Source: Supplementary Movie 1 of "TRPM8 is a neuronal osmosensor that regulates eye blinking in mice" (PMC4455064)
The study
The authors ask which mouse peripheral sensory neurons respond to changes in extracellular osmolality and by what mechanism, using calcium imaging, electrophysiology, corneal nerve recordings and observation of mouse behaviour.

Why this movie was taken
It is an example of the calcium imaging. Neurons dissociated from adult mouse dorsal root ganglia (DRG), on coverslips, are loaded with the calcium dye Fura-2. The image is the 340/380 nm ratio in pseudocolour; no colour bar is visible in the supplied frames, but blue is presumably low calcium and green to yellow to red higher. Solutions are applied locally in sequence: a hyperosmotic one, icilin (an agonist of the cold-sensitive channel TRPM8), and 50 mM KCl, which depolarizes neurons and identifies them. On-screen text (such as "Wash") marks the solution. Single panel. The methods give one image pair every 2 s; playback speed, scale, genotype and exact osmolality are not stated for this movie.

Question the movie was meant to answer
How do individual DRG neurons respond, in calcium signal and in appearance, to each of the applied solutions?

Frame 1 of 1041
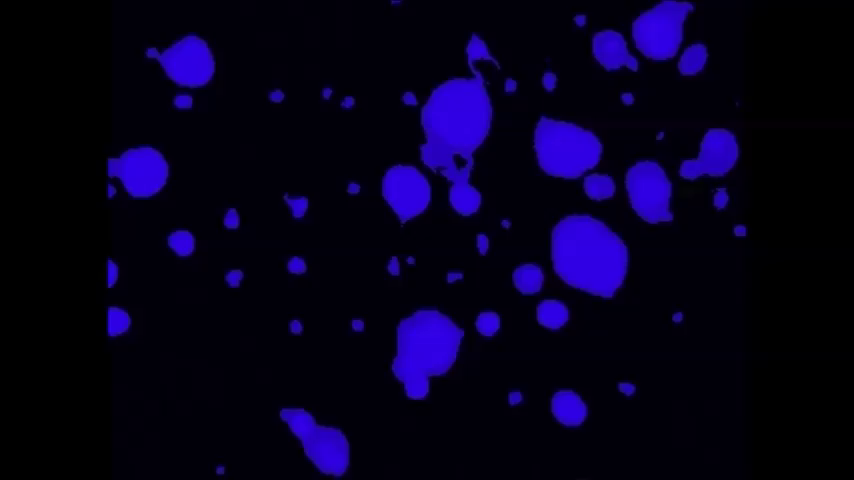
These are sensory neurons dissociated from mouse dorsal root ganglia, now at rest and holding their cytosolic calcium low: Fura-2 reports a uniformly low ratio across every cell body, and none stands out as active. The uniformity is partly the display's, because all resting cells sit at the bottom of its scale, so small differences or small rises below that floor would not show. In neurons generally, pumps and exchangers keep free calcium near 100 nM, more than ten-thousandfold below the bath, so even brief opening of calcium-permeable channels should raise the ratio.

The culture is mixed. Large, rounded somata probably belong to neurons with myelinated axons, such as touch receptors and proprioceptors, while smaller somata probably include nociceptors and thermoreceptors. Several taper into short processes, likely regrowing neurites or axon stumps, and some have smaller attached cells, possibly satellite glia. The tiniest bodies may be glia or fragments; shape alone cannot settle this.

Each solution asks a different question. Hyperosmotic fluid draws water out, so cells should shrink, and any osmosensitive neurons may admit calcium. Because Fura-2 is ratiometric, dye concentrated by shrinkage should not by itself mimic a rise. Icilin will identify cells with functional TRPM8, known from other work to be a minority of mostly small neurons. High KCl will depolarize all cells, but only those with voltage-gated calcium channels, chiefly neurons, should respond strongly.

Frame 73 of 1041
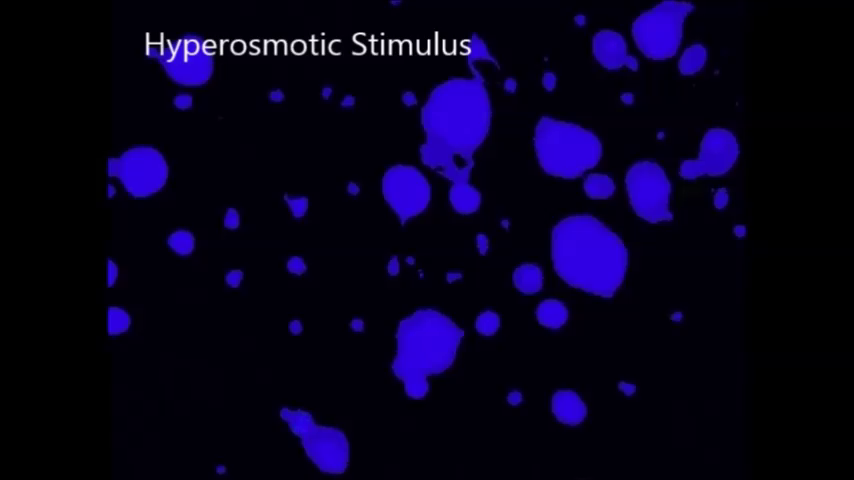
The neurons have not yet responded to the hyperosmotic solution, although its label has been on since about frame 19. Fura-2 still reports a low ratio in nearly every soma, large or small, and the cell outlines keep their size to within about 1–3%, so the osmotic step has probably not yet reached the cells.

The one event comes from the smaller partner of the paired cells at the lower edge. Its calcium lifts slightly across the whole cell at about frame 55 and sinks back almost to rest by 73, a fast rise and slower decay typical of a small calcium transient in an excitable cell. Because no soma has begun to shrink, spontaneous activity is a likelier cause than osmolality. Its size is uncertain, since only the part above the bottom of the display range is visible.

The label probably marks the solution switch, with the fluid around the cells still being exchanged. The quiet cells may still respond later, so this delay does not show that any of them is insensitive.

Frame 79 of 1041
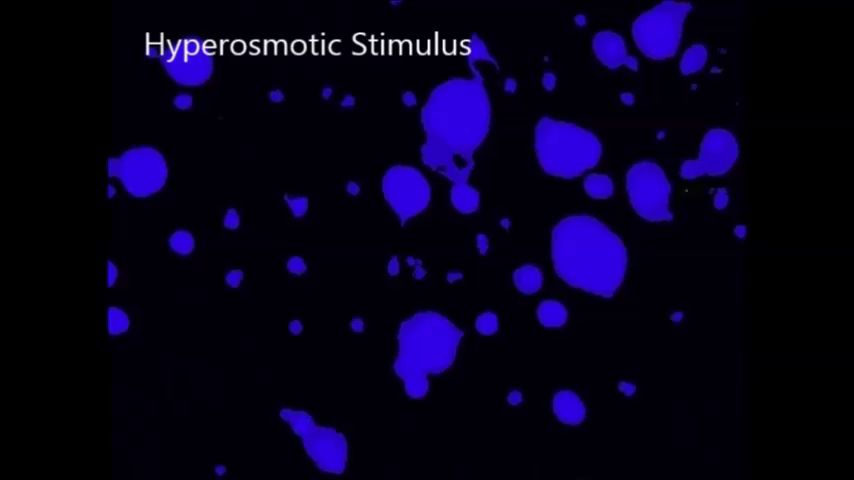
The neurons are beginning to lose water to the hyperosmotic solution while still holding their calcium low. Between frames 73 and 79, most small round somata, the lower pair and the large soma with the attached smaller cell lose about 6–9% of their outline area. The largest somata have lost only about 1–2%. The tiniest bodies keep their outlines, so neither drift nor a focus change explains the shrinkage. If it is equal in all directions, a total area loss of 7–10% means roughly 10–15% of cell volume.

Small cells should lose water faster because they have more membrane per unit volume. The early response of one large soma suggests that the solution also reaches some cells first.

Fura-2 shows no clear rise in any soma, so early water loss has not yet produced a visible calcium response. Faint specks appearing beside tiny bodies may be dim processes or fragments crossing the display threshold as dye concentrates; they are not evidence of signalling.

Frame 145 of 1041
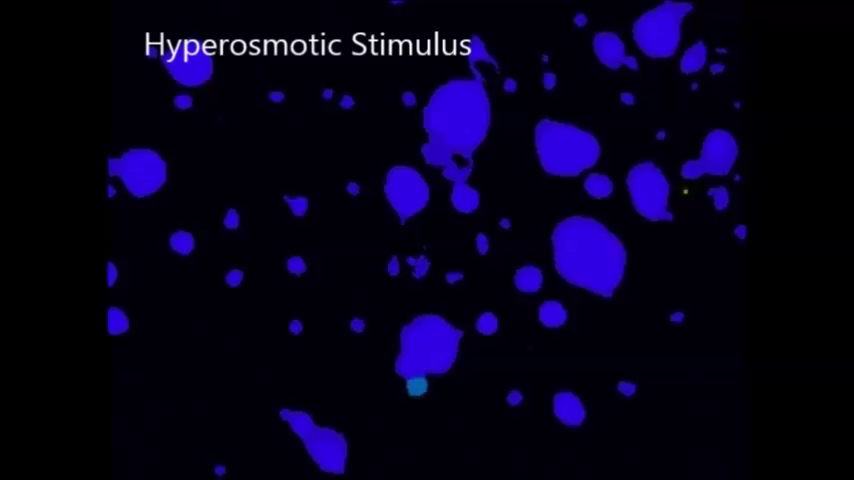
One small cell, attached to the underside of a large neuron, has begun to let calcium rise in its cytosol: its Fura-2 ratio leaves rest at about frame 133 and keeps climbing to a moderate level. The large neuron beside it stays low up to their shared border, so the calcium rise has not visibly spread between them.

Water loss is now unmistakable. All the measured somata have lost about 5–18% of their outline area; small ones had nearly finished by frame 91, while most of the larger ones are still shrinking. The tiny bodies show no consistent loss, which argues against a focus or display effect. The responder itself had narrowed by more than a tenth by frame 109, before its calcium rose, so shrinkage precedes the signal. Yet its equally shrunken neighbours stay silent. Shrinkage alone is therefore not enough; the responder probably has channels or signalling they lack. Calcium could enter through osmosensitive cation channels, through voltage-gated channels after depolarization, or come from stores. Coincidental spontaneous activity remains possible for a single cell.

Its size would fit a small sensory neuron, but glia are not excluded; KCl should help decide, and icilin will test for TRPM8.

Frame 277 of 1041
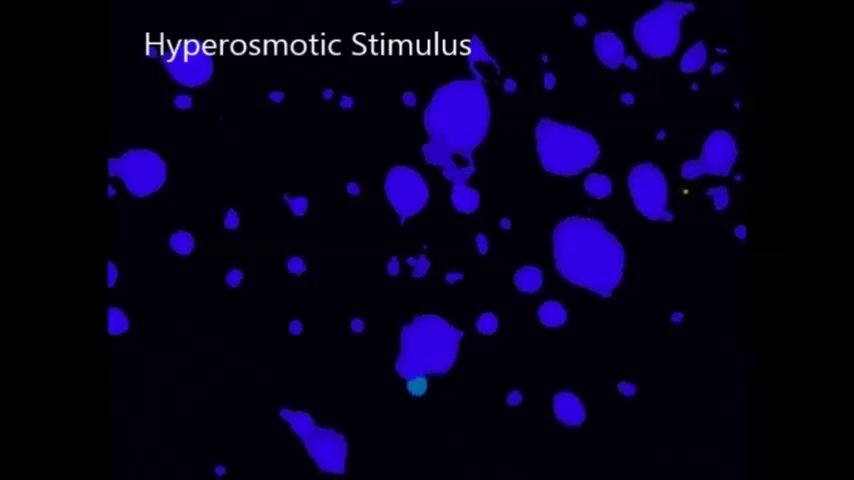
The small responder's calcium rise has peaked and is now being reversed, although the hyperosmotic label is still on. Its Fura-2 ratio reaches a plateau from about frame 169 to 217, highest near 181, then falls steadily to about its frame 145 level, still above rest. Clearance by membrane pumps, sodium–calcium exchange, stores and mitochondria must therefore now exceed calcium entry or release. Probably the entry has weakened: channels may be desensitizing, which calcium itself promotes in several TRP channels, or firing may be adapting.

Recovery of cell volume is an unlikely explanation, because the responder's own outline stays narrowed and its neighbours stay drawn in, several large somata shrinking slightly further until about frame 217. That persistent shrinkage also argues against a fading local stimulus. Regulatory volume increase, if these cells have it, is therefore not visible on this timescale.

No other cell joins, and the attached large neuron remains low throughout, supporting a response that depends on cell type. The single smooth rise and fall fits an osmotic response, but one cell still cannot exclude spontaneous activity.

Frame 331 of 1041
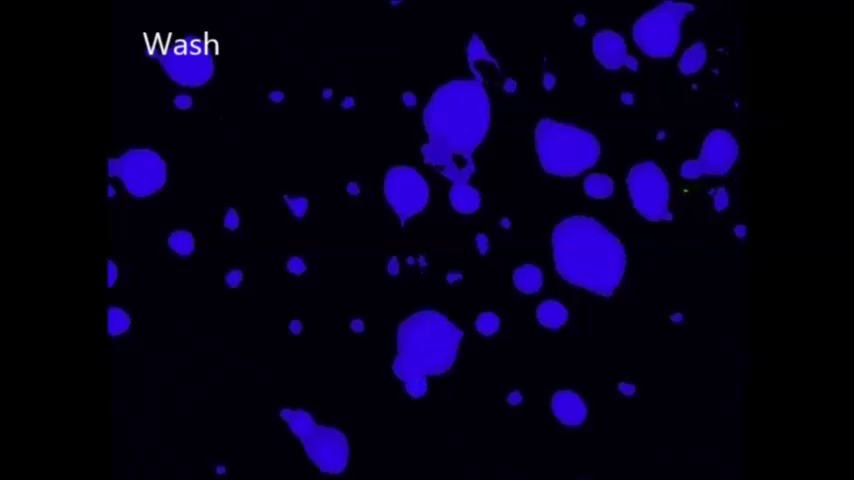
The neurons are taking water back now that external osmolality is falling, and the small responder has cleared its remaining calcium. Its Fura-2 ratio is still raised as the wash label appears at about frame 293, drops steeply around frames 301–307 and matches its neighbours by 313. Removing the stimulus presumably closes the remaining calcium entry pathway, letting pumps and exchangers finish recovery.

Re-expansion begins at frames 283–289, as the hyperosmotic label ends. By 331 most small somata and the large neuron attached to the responder have regained most of their lost area, whereas the largest soma and several other large ones have recovered only a third or so. This matches the order in which most of them shrank, as expected if water exchange depends on membrane area per unit volume and on local solution arrival. The responder also begins to widen. Meanwhile, faint fragments shrink or break up, as expected if dye is diluted below the display threshold. Dilution would not push soma borders outward, so swelling is real.

Because swelling waited for the stimulus to end, a fading stimulus explains the earlier calcium decline poorly; adaptation or desensitization fits better. This timing strengthens the osmotic link, but one cell exposed once cannot exclude coincidence.

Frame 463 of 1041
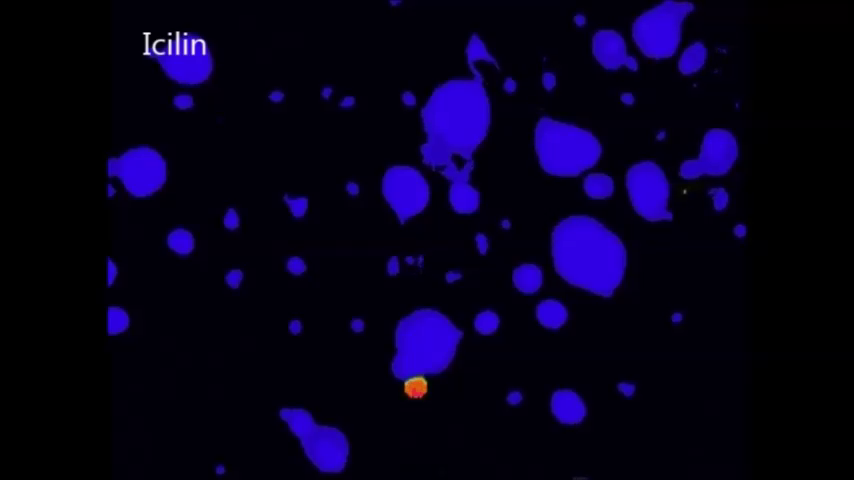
The small cell that responded to hyperosmotic fluid now responds strongly to icilin, so it is probably a TRPM8-expressing, cold-sensing neuron. Its Fura-2 ratio stays at rest well after the icilin label appears, jumps between frames 397 and 419, remains near its peak at 441 and is lower by 463. The rise is steeper and much larger than its osmotic response, consistent with many TRPM8 channels admitting calcium, and probably with depolarization recruiting voltage-gated channels.

The early decline, with icilin still labelled, fits TRPM8's known calcium-dependent desensitization, alongside clearance. The lower ratio where it meets the large neuron may reflect mixed light from the two cells rather than a calcium gradient.

No other cell responds, including that large neighbour. One cell answering both stimuli makes a chance osmotic response less likely and weakens the glial reading. It suggests TRPM8 as the osmotic pathway but does not prove it: the two sensitivities may merely coexist, and icilin can also activate TRPA1.

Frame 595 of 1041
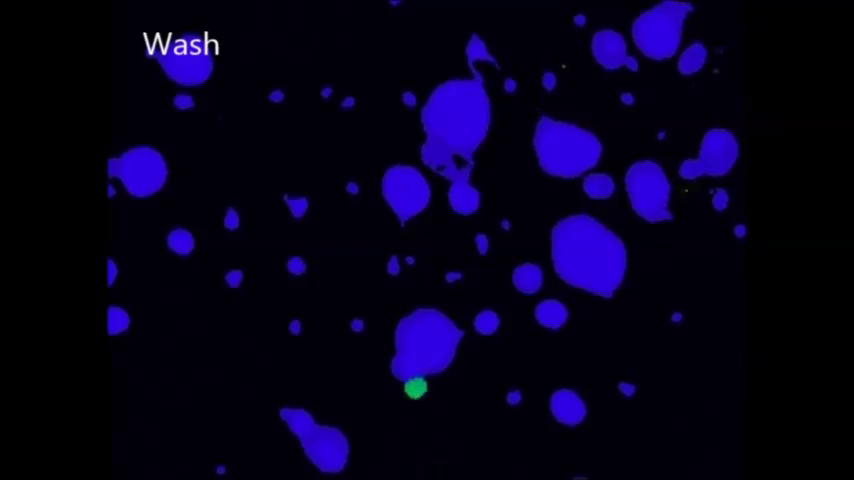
The icilin-responsive neuron is clearing its calcium load, but more slowly than after the osmotic stimulus. Its Fura-2 ratio dips to a minimum near frame 481, regains only about half of that loss by 499–511, then drops steeply from 517 and declines more gradually under the wash label, which appears at 529. At 595 it is still above rest. The partial rebound suggests renewed firing or channel opening on top of a declining response, so some desensitization of TRPM8 remains possible.

The steep fall starts two or three images before the wash label. It may mean that icilin is already leaving, since somata also began to swell just before the earlier wash label, or that a burst of activity has ended; only the slower phase clearly belongs to the wash. The slow tail could reflect mitochondria releasing calcium they took up, or residual icilin, a lipophilic compound, keeping some channels open; the ratio cannot separate these.

The neighbours stay low in calcium while their somata finish regaining the water lost to hyperosmotic fluid, several large ones growing by another 3–5% in area. Swelling alone therefore evokes no visible calcium entry in them. The responder's continuing recovery argues against calcium overload and lasting membrane damage.

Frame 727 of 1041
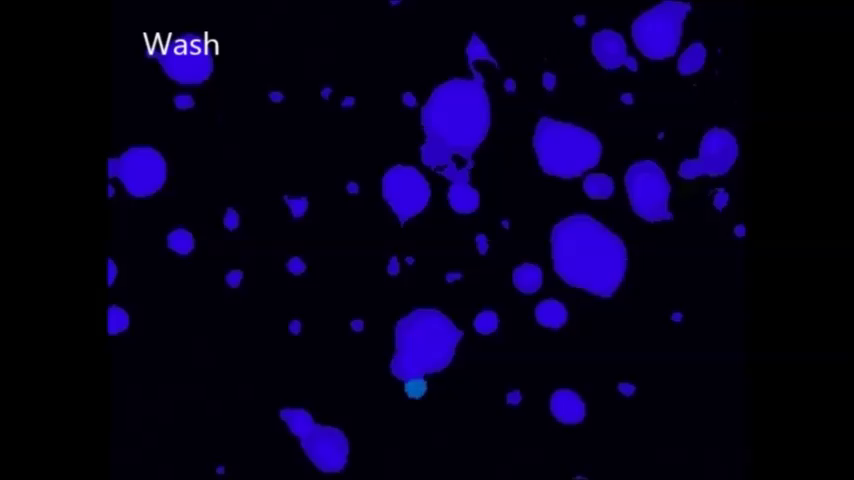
The icilin-responsive neuron keeps lowering its calcium throughout the wash, but has not reached rest. Its Fura-2 ratio falls smoothly, with a brief levelling near frames 601–613 and no new rebound, and at frame 727 it stands about where it did when the hyperosmotic wash began.

From that same level this cell returned to rest within about 20 frames when the hyperosmotic solution was washed out, whereas now it is falling only gradually, so limited pump capacity alone is an unlikely explanation for the slow tail. More likely, a small calcium source is still opposing clearance: mitochondria unloading what they took up during the larger response, or TRPM8 channels kept open by icilin that is slow to leave the membrane. Sodium gained during strong activity could also weaken sodium–calcium exchange. The smooth decline makes continued large bursts of firing less likely, but cannot separate these options.

The other cells hold their calcium low and are now close to their starting size, so the tail belongs to this neuron's own history. Its continuing recovery should leave room to detect a KCl response.

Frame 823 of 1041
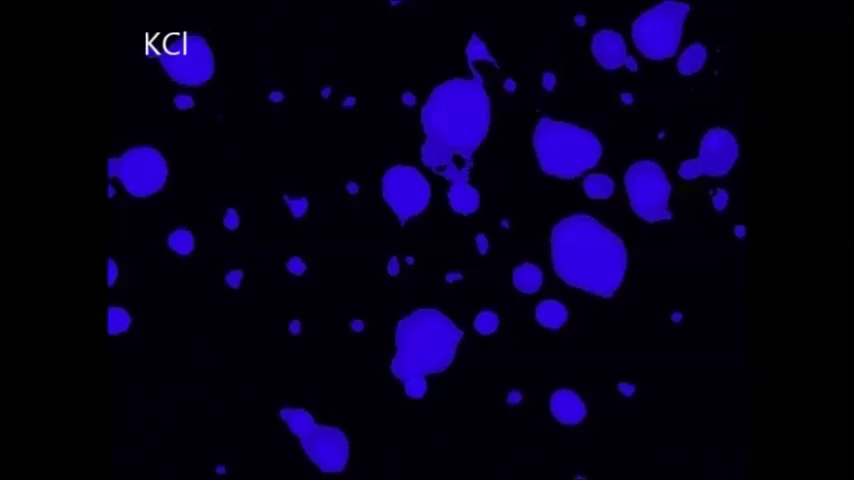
The icilin-responsive neuron has now finished clearing its calcium, so whatever small source was opposing clearance has run down. Its Fura-2 ratio falls further through frames 743 and 759, is only marginally raised at 775 and closely matches its neighbours by 791, while the wash continues. This fits either mitochondria emptied of the calcium they had taken up or the last icilin leaving the membrane; the smooth ending does not separate them. Full recovery does argue against a persistent leak, and shows that the cell still has working pumps and exchangers after its large response.

The KCl label has appeared by frame 823, but no soma yet shows a calcium rise. Responses also lagged the labels for the hyperosmotic solution and icilin, so potassium has probably not yet reached the cells at a depolarizing level. This is therefore a shared resting baseline, and says nothing yet about which cells are excitable neurons.

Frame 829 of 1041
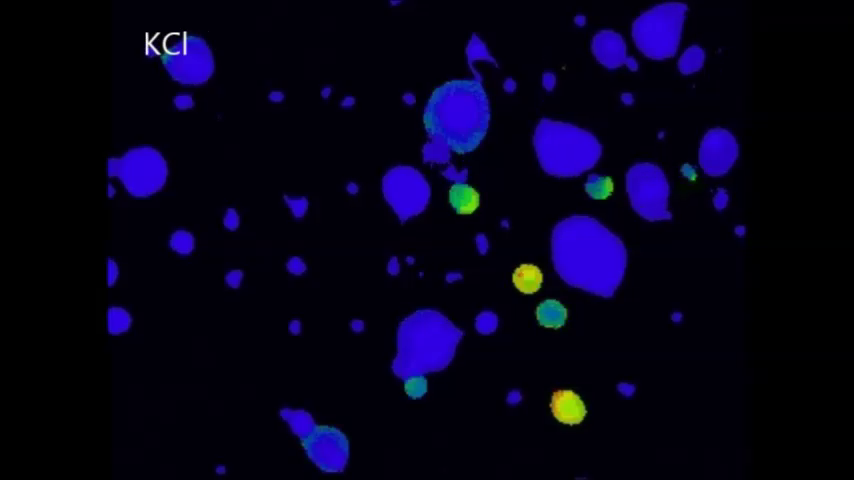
Potassium has now reached the cells and is depolarizing them, so excitable neurons are probably opening voltage-gated calcium channels. Within six frames the Fura-2 ratio jumps in several small, round somata, including the small icilin-responsive cell. This firmly supports calling it a neuron and shows that its calcium entry machinery survived the earlier loads. Several cells that ignored both hyperosmotic fluid and icilin now respond, so they were healthy and able to report calcium; their silence was probably real insensitivity.

The uppermost central large soma and the larger partner of the lower pair show a rise only around their rims. This fits calcium entering across the plasma membrane before buffers and uptake let it spread inward, with the nucleus probably lagging. Small somata may fill faster because they have more membrane per unit volume, though channel density could also differ. Most other large somata and the tiniest bodies are still low, but so early that they cannot yet be called unresponsive.

Several of these still-low large somata have nevertheless lost about 5–8% of their outline area since frame 823, while the tiny bodies have not. This could be water loss, if KCl was added without removing sodium, or dimming of thin edges as calcium starts to rise there.

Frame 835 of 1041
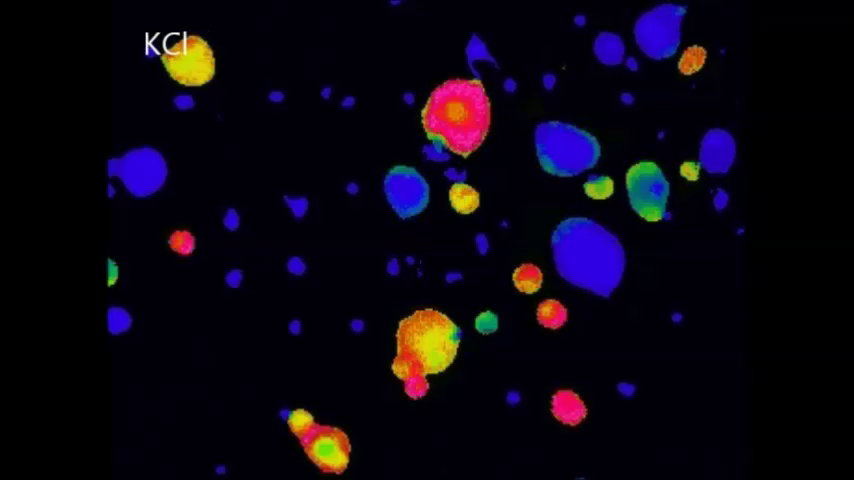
Depolarization by potassium is now driving calcium into large neurons as well as small ones. The large neuron attached to the icilin responder rises for the first time, so its silence during the osmotic and icilin steps reflects missing sensitivity, not poor health or failed dye. The smaller partner of the lower pair also rises, making it probably a neuron.

Calcium is moving from the membrane inward. The two large somata that had raised rims at 829 are now high throughout but lowest at their centres, as expected if the nucleus fills last, while the teardrop-shaped and largest somata are only beginning at their edges.

The uppermost central large soma has overtaken several small cells, so surface-to-volume ratio alone, which I suggested earlier, cannot set the order; calcium channel density, buffering and uneven arrival of potassium probably contribute. Most of the tiniest bodies stay low, fitting glia or fragments. A few large somata are also still low, but may only be late.

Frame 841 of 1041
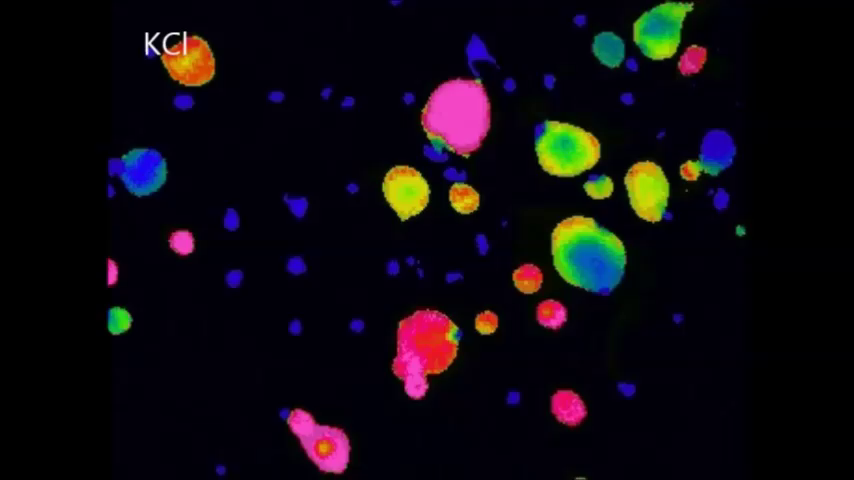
Potassium depolarization has now recruited nearly all the large neurons, confirming that several low somata at 835 were late rather than unresponsive. The teardrop-shaped soma and its medium-sized neighbours rise strongly, while the large soma at the culture's left margin is only beginning. The large soma at the opposite margin is raised only where it borders a small responding cell, which could be early entry or mixed light.

The largest soma carries a steep calcium gradient from the pole that lifted first toward its still-low interior. Channels are probably denser there, or local thickness or an off-centre nucleus delays filling elsewhere. Calcium has evened out in the uppermost central soma, though display saturation could hide a remaining gradient; the lower pair's larger partner keeps a lower centre, probably its nucleus.

Early and late cells sit side by side, so uneven potassium arrival alone cannot set the order. A few small cells barely rise further, suggesting entry nearing balance with clearance. One tiny body at the margin now responds, but most stay low, consistent with glia or fragments.

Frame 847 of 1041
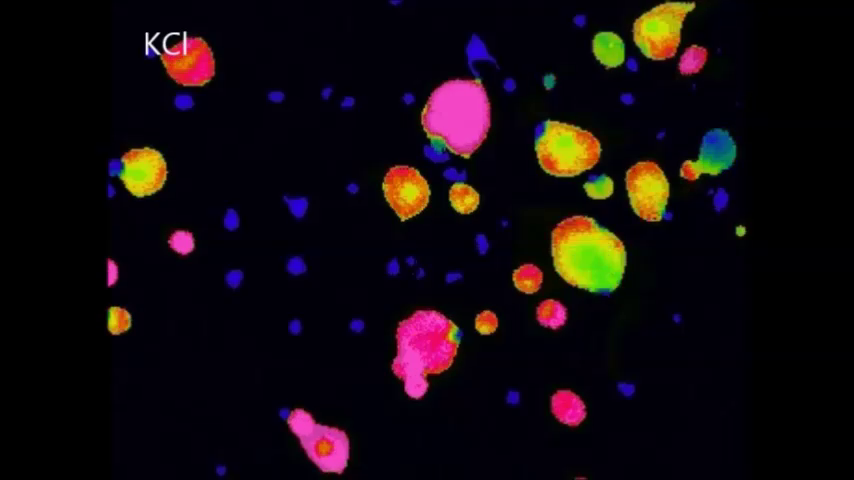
Depolarization has now brought the last large neurons into the response, while calcium spreads deeper into those already active. The late soma at the left margin catches up sharply, within one image step going from just above rest to a fairly high ratio. Its counterpart at the opposite margin, previously raised only beside its small neighbour, is now lifted almost throughout, so mixed light alone cannot explain its response. The remaining gradient away from that contact suggests entry concentrated there, perhaps with a nucleus delaying the far side; transfer between the cells is possible but untested.

The largest soma's interior rises strongly and its gradient flattens, as expected if diffusion and continuing entry overcome local buffering. In contrast, the lower pair's larger partner keeps its low centre nearly unchanged, so slow filling may be only part of the cause; Fura-2 can also report differently inside a nucleus.

Several early small cells have plateaued, suggesting entry balances clearance, or dye nearing saturation in the brightest. One more tiny body lifts, but most remain low.

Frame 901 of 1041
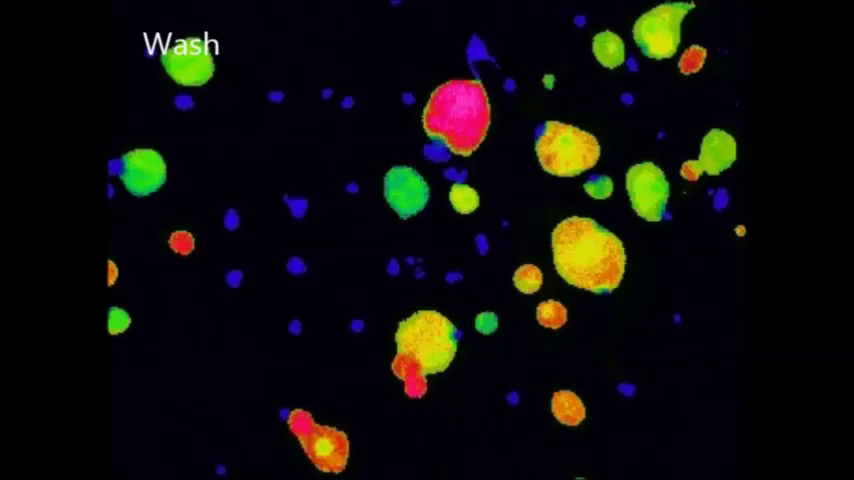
The neurons are shutting off calcium entry as wash removes the potassium: repolarization should close their voltage-gated channels, letting pumps, exchangers and mitochondria lower calcium. Before that, the late large neurons, including the largest soma, fill to a high Fura-2 ratio by about frame 865, and most cells then hold a plateau where entry balances clearance. A few early responders sag while KCl is still labelled, probably through calcium channel inactivation.

Between frames 892 and 901 the ratio falls in nearly every responder, but unequally. The icilin responder and the lower pair's smaller partner stay higher than their large neighbours, so adjoining cells clear independently; surface-to-volume ratio alone would predict the opposite. Stronger loading, slower extrusion or mitochondrial release could explain this, and display saturation hides true peaks.

The lower pair's larger partner keeps its low centre throughout the plateau, so slow filling now looks unlikely; a nuclear difference in calcium or dye behaviour fits better. Most of the tiniest bodies never respond, as expected of glia or fragments.

